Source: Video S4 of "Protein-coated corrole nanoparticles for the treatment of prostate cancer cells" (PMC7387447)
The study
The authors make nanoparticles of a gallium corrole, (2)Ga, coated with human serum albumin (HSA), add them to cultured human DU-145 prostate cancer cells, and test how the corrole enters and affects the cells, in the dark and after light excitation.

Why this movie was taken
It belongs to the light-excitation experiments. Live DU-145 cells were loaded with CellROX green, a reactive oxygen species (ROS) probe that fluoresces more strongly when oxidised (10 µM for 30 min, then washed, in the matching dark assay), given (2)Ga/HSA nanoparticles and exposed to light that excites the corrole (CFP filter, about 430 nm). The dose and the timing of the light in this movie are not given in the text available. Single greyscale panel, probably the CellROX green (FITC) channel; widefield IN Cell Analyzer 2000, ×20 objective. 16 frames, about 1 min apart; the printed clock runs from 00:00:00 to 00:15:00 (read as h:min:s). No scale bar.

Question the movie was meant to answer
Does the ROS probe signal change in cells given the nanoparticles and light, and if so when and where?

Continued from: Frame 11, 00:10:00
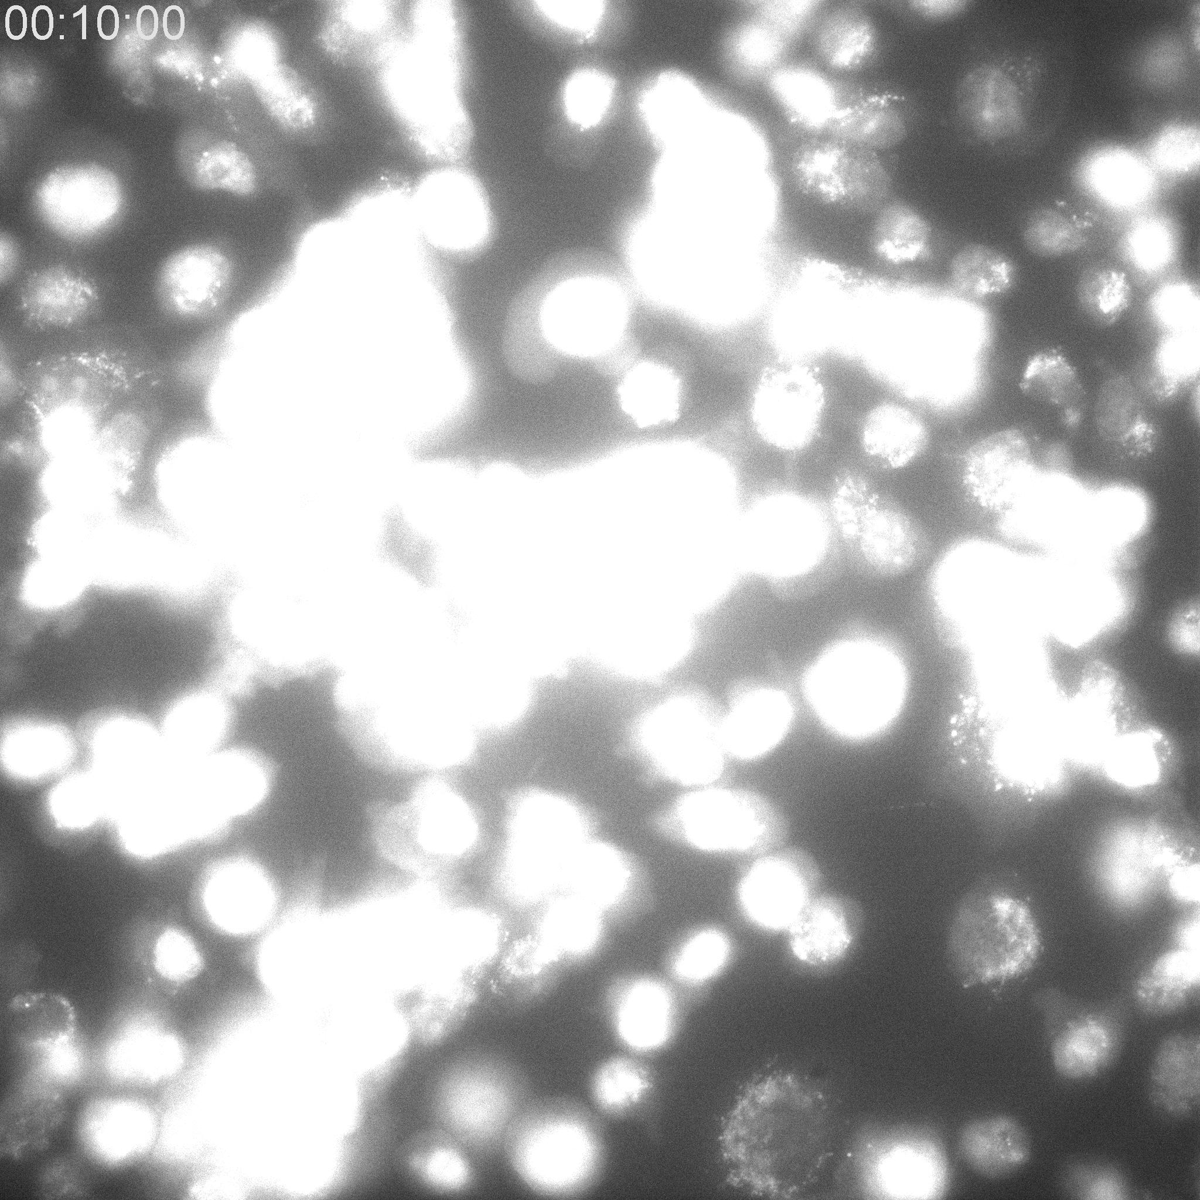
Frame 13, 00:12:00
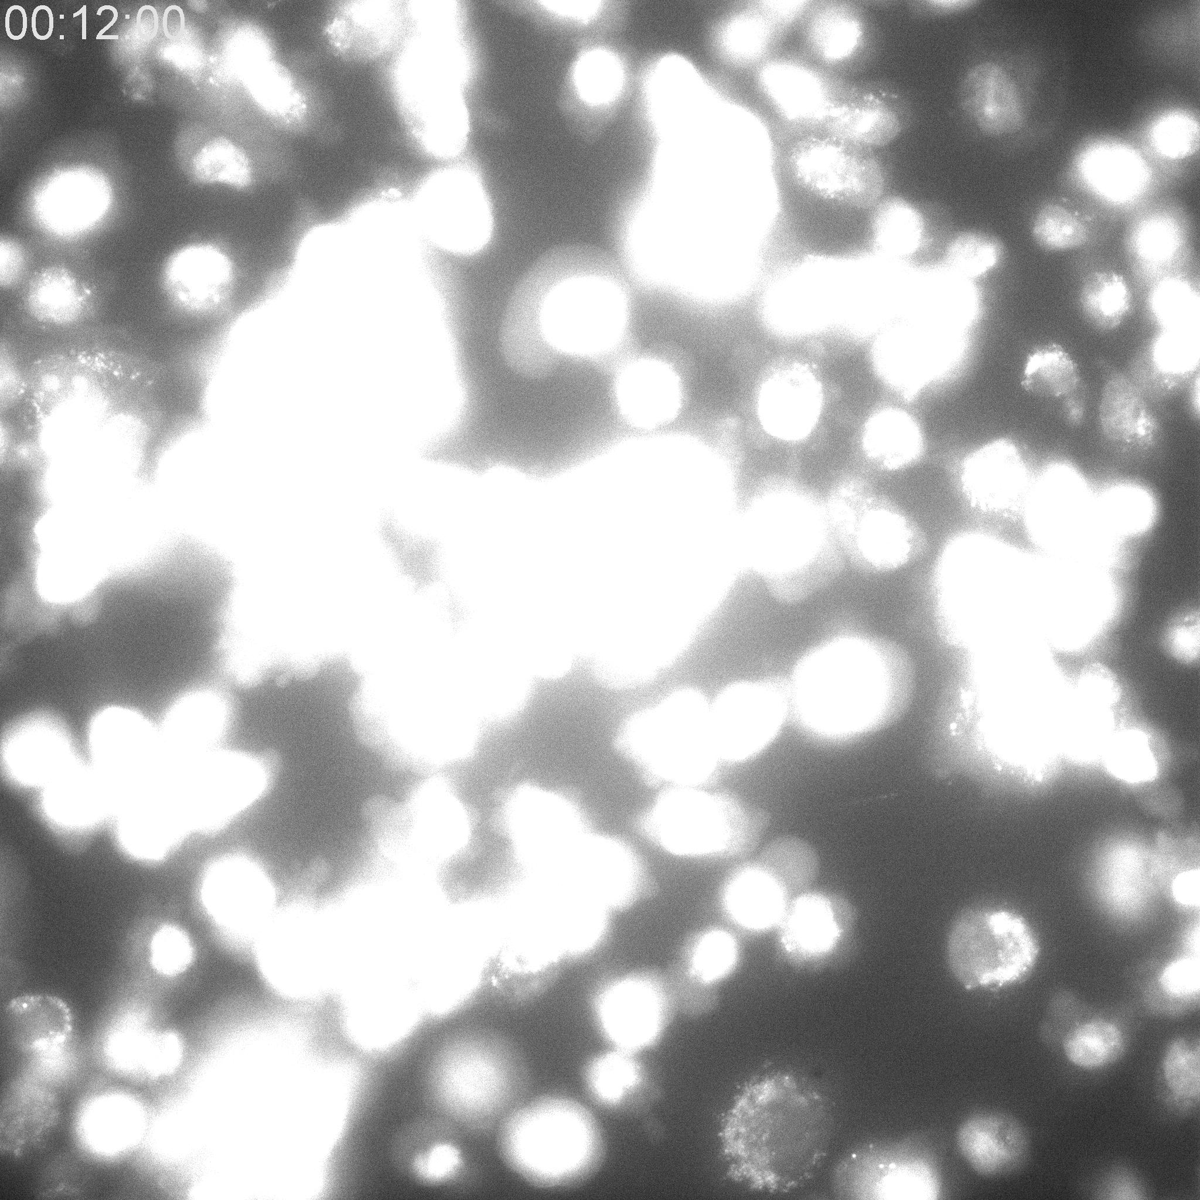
More cells are now losing control of their surface, and smooth lobes on separate cells make blebbing a better explanation than defocus. Below the central cluster, a saturated cell grows a dim, round lobe that was just starting at 00:10 and enlarges through 00:12; the small elongated cell beneath it also gains one, and the large round cell nearby, smooth at 00:10, gets a one-sided rim again by 00:12. In other work, blebs of this kind form when membrane detaches from a disrupted cytoskeleton and internal pressure drives it outward (PMC3513597); oxidised lipids or cytoskeletal proteins could start that here. The lobes hold their faint signal, so there is no visible sign of rupture.

Oxidation takes two routes in the late cells. Right of the central cluster, what is probably one cell, with its grains to one side of its nucleus, brightens that nucleus at 00:11 and nearly saturates it by 00:12 while the grains fade into haze. An isolated cell near the lower right does the reverse: its crescent of mitochondria-like grains, present since the start, brightens until parts merge, while the nuclear side stays dimmer and the cell tightens into a sphere. The large flat cell at the lower edge follows this second pattern.

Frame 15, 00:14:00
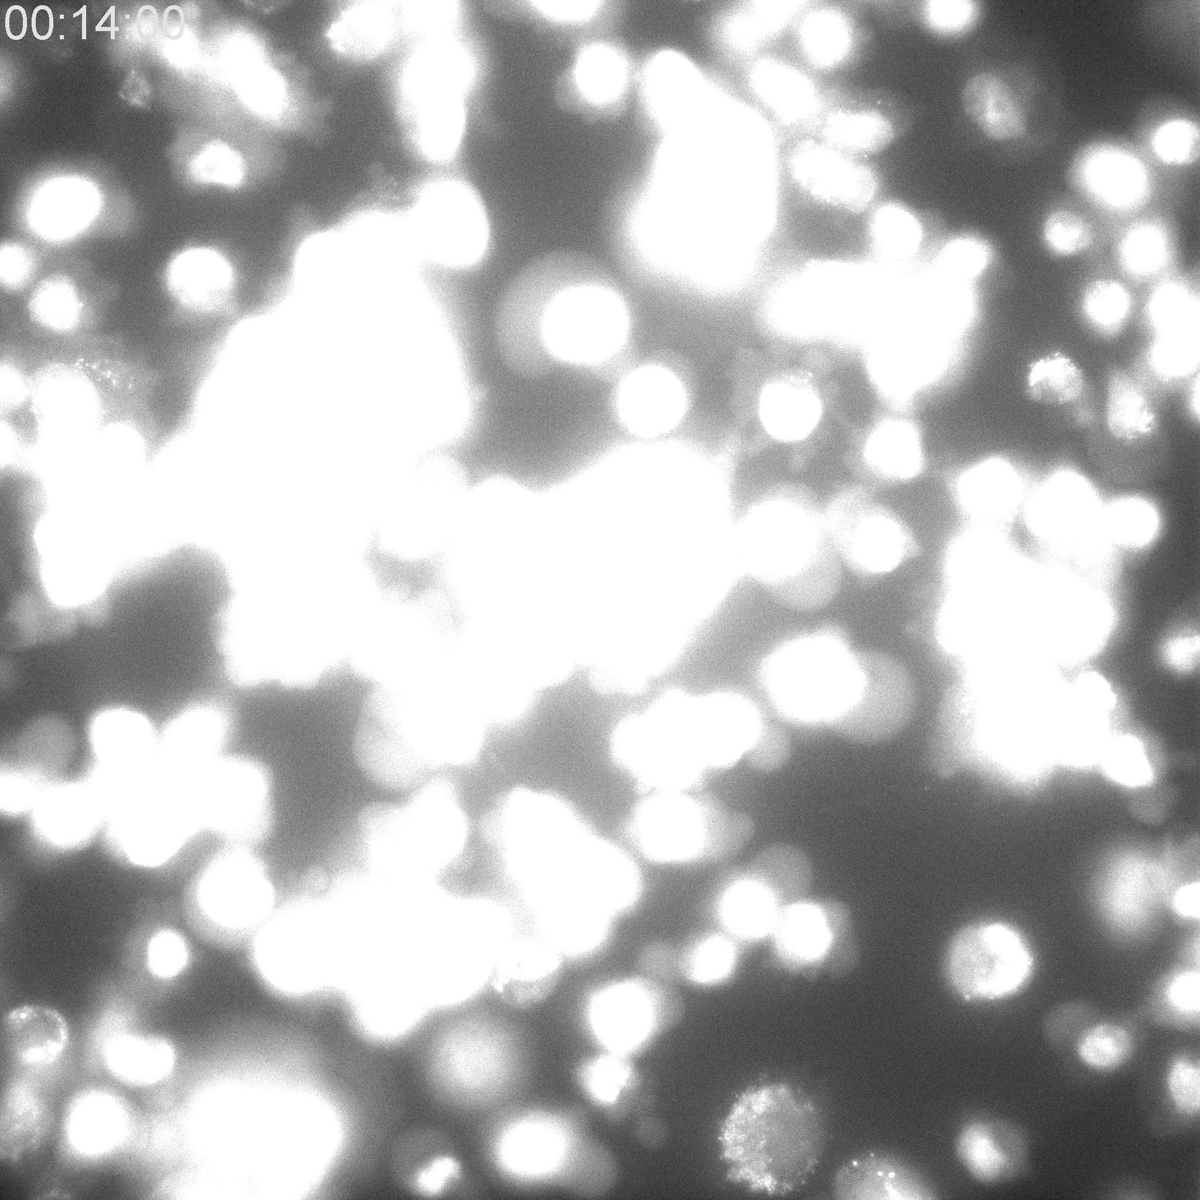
Membrane failure is now outpacing new oxidation: cells that saturated earlier are ballooning. The large round cell right of the lower centre, whose earlier lobes came and went, turns its one-sided rim into a broad, smooth lobe by 00:13 that stays at 00:14, while its bright body becomes oval and shifts away from it. A cell at the edge of the left-hand cluster swells a dim lobe within one minute, and separate cells near the upper left and lower edge also gain one. Not every lobe lasts: the small elongated cell loses the lobe beneath it by 00:13 as another opens on its other side. Most now persist, however, which suggests that the actin cortex can no longer pull membrane back. Swelling driven by ion and water entry with failing ATP (oncosis, PMC3513597) is a likely reading, though no ATP, ion or death marker is shown. The lobes' faint probe signal argues against wholesale rupture.

Late responders still convert: small granular cells at the upper right lose their grains to saturation. In the lower-right cell, the grain crescent merges into a smooth saturated area while its nuclear side brightens behind it. The large flat cell at the lower edge still lags, but its grains and nucleus are both brightening faster.

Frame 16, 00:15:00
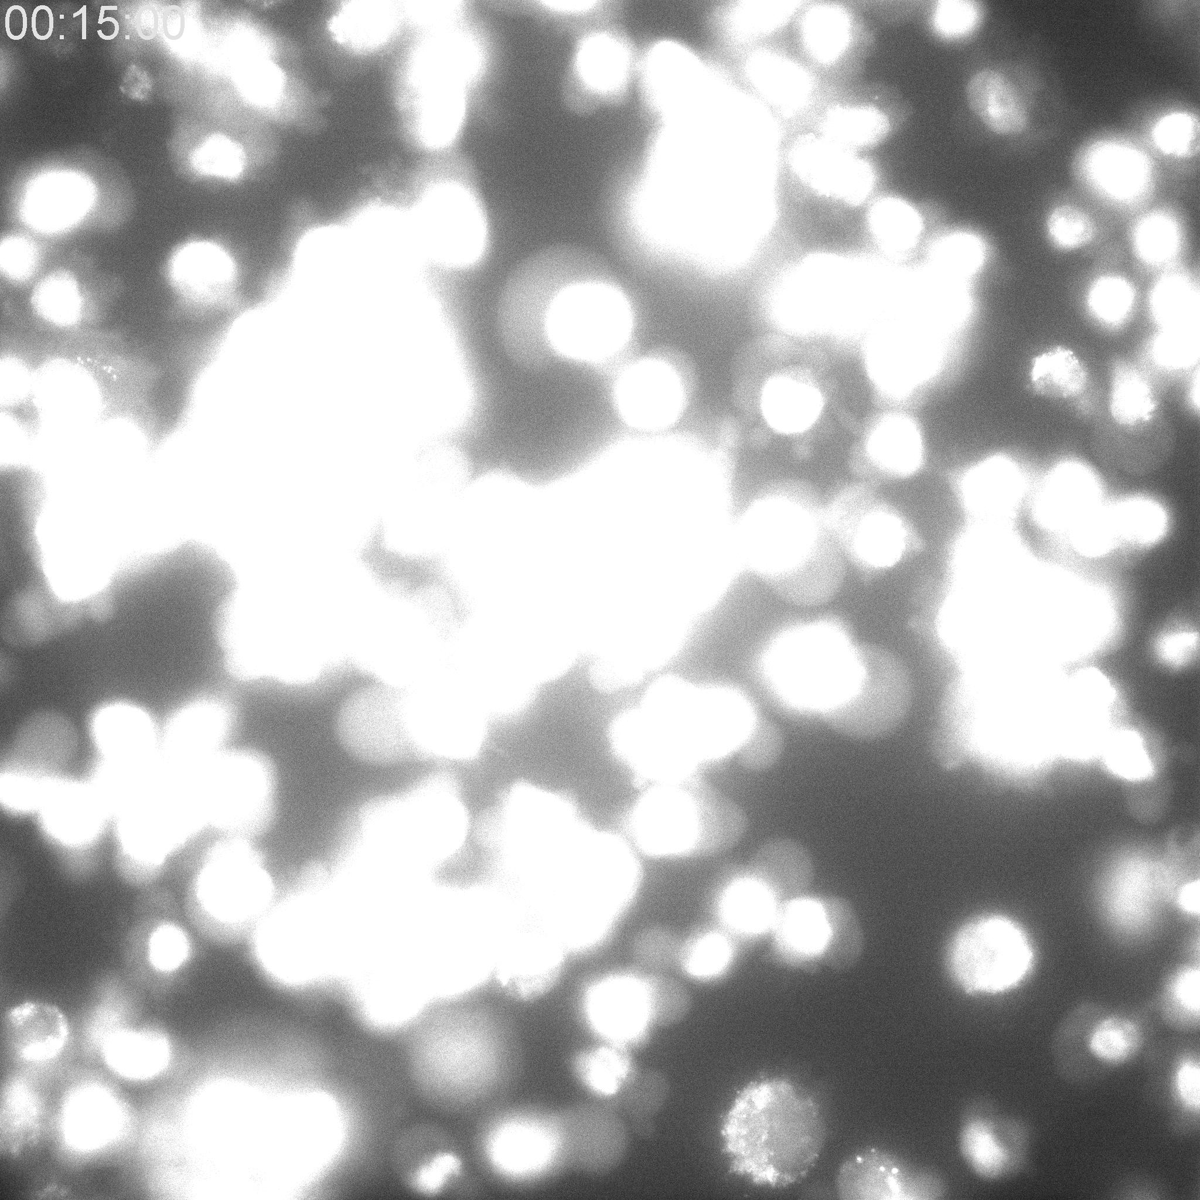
By 15 minutes, the oxidised cells are mainly failing at the surface. The central-cluster cell's lower-side lobe bulges farther out as a distinct sphere, and near the lower edge another lobe becomes rounder and more separate from its saturated body. The cell below the upper-right cluster, whose nucleus saturated by 00:10, loses its last visible grains while smooth, dim lobes widen around a bright core that keeps shrinking. Organelle disruption, nuclear or cell contraction and membrane detachment therefore coincide in one cell, without showing which drives which. Water entry through ion-leaky membranes probably drives the swelling; the still-bounded, faintly labelled lobes show no clear rupture.

The isolated lower-right cell saturates more of its interior. The large flat cell near the lower edge keeps its grains, but parts of them now saturate and its nucleus brightens quickly, so its response was delayed, not prevented.

Overall, the probe responds within minutes and cell by cell. Nuclear filling leads in many flat cells and grains lead in a few; early blebs come and go before lasting lobes take over. The study's companion control cells show none of the rise over the same 15 minutes. This fits corrole-driven ROS, but the control's exact conditions are not given and no death marker is shown, so cause and death both remain unproven.

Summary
Light-excited gallium corrole can pass energy to oxygen, making ROS that drain antioxidants and damage membranes. CellROX reports that oxidation, but it also binds DNA, so its location is not simply where ROS form. At 00:00 the DU-145 cells carry weak signal in mitochondria-like perinuclear grains, with dark nuclei, as in the companion control; thick, rounded cells look brighter. Rounded and clustered cells climb steeply by 00:02–00:04, while flat cells' nuclei and probable nucleoli begin to fill. From 00:06 to 00:10 flat cells convert one by one, the nucleus often saturating while grains stay visible, and some then lose their grains; in a few late cells the grains lead instead. Blebs appear by 00:03 on one large round cell and come and go for about ten minutes; lasting lobes start on another cell at 00:07 and are widespread by 00:12–00:15, probably membrane lifted from a failing actin cortex and swollen by water. The large flat cell near the lower edge keeps its grains, but its nucleus rises steadily and fastest at the end, so it is delayed, not resistant.

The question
Yes, the probe signal rises strongly, and the movie answers when and where only partly. The rise shows within the first minute, reaches about three quarters of the field by 00:04 and about nine tenths by 00:06. It starts in cytoplasmic grains and rounded cells, then fills nuclei, most clearly at 00:04–00:08. The study's companion control stays flat for 15 minutes with grains and dark nuclei unchanged, and shows no such widespread lobes, which makes lamp drift or routine imaging light unlikely causes. In the study's movie of nanoparticles without deliberate corrole excitation, the same probe rises too, but only clearly after about 00:06 and mainly in nuclei that are already the main site of signal at the start. Light therefore seems to speed and worsen the response, though staining and exposure may differ. Saturation hides the final size of the rise and makes the plateau after 00:12 unreliable. Because the control's exact light and corrole conditions are not given, direct effects of the excitation light on probe or cells are not fully excluded.

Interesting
First, some nuclei seem to shrink as they brighten. In a flat cell near the upper right whose nucleus stays largely unsaturated, the nuclear outline loses about a third of its area from 00:08 to 00:15, mainly in width. The bright core of the ring-shaped cell right of the upper centre also loses about a third from 00:11 to 00:15. In the flat cell left of the lower centre, glare hides any change. Chromatin condensation, water loss, cell contraction or a turning nucleus could explain it; high confidence in the shrinking outlines, low in the cause. A far-red DNA dye or tagged histone, imaged confocally, would test it.

Second, blebs change character. On the large round cell they retract and reappear elsewhere within a minute or two until about 00:12, then one balloons and stays. In other work, retraction needs a re-formed, contracting cortex (PMC4632591), and swelling with ATP loss drives lasting blebs (PMC3513597). With other photosensitisers, weaker light gave blebbing in about ten minutes and stronger light swelling and rupture (PMC9655257). The switch may mark cortex or ATP failure; high confidence in the switch, moderate in the cause. Membrane and actin markers, an ATP sensor, propidium iodide, caspase inhibitors and osmotic protectants would test it.

Third, cells convert abruptly at very different times, sometimes beside saturated neighbours. A threshold set by corrole load or glutathione reserve is possible; high confidence in the asynchrony, low in the cause. Measuring corrole per cell before illumination, then altering glutathione or adding catalase outside cells, would separate uptake, defence and spreading peroxide.

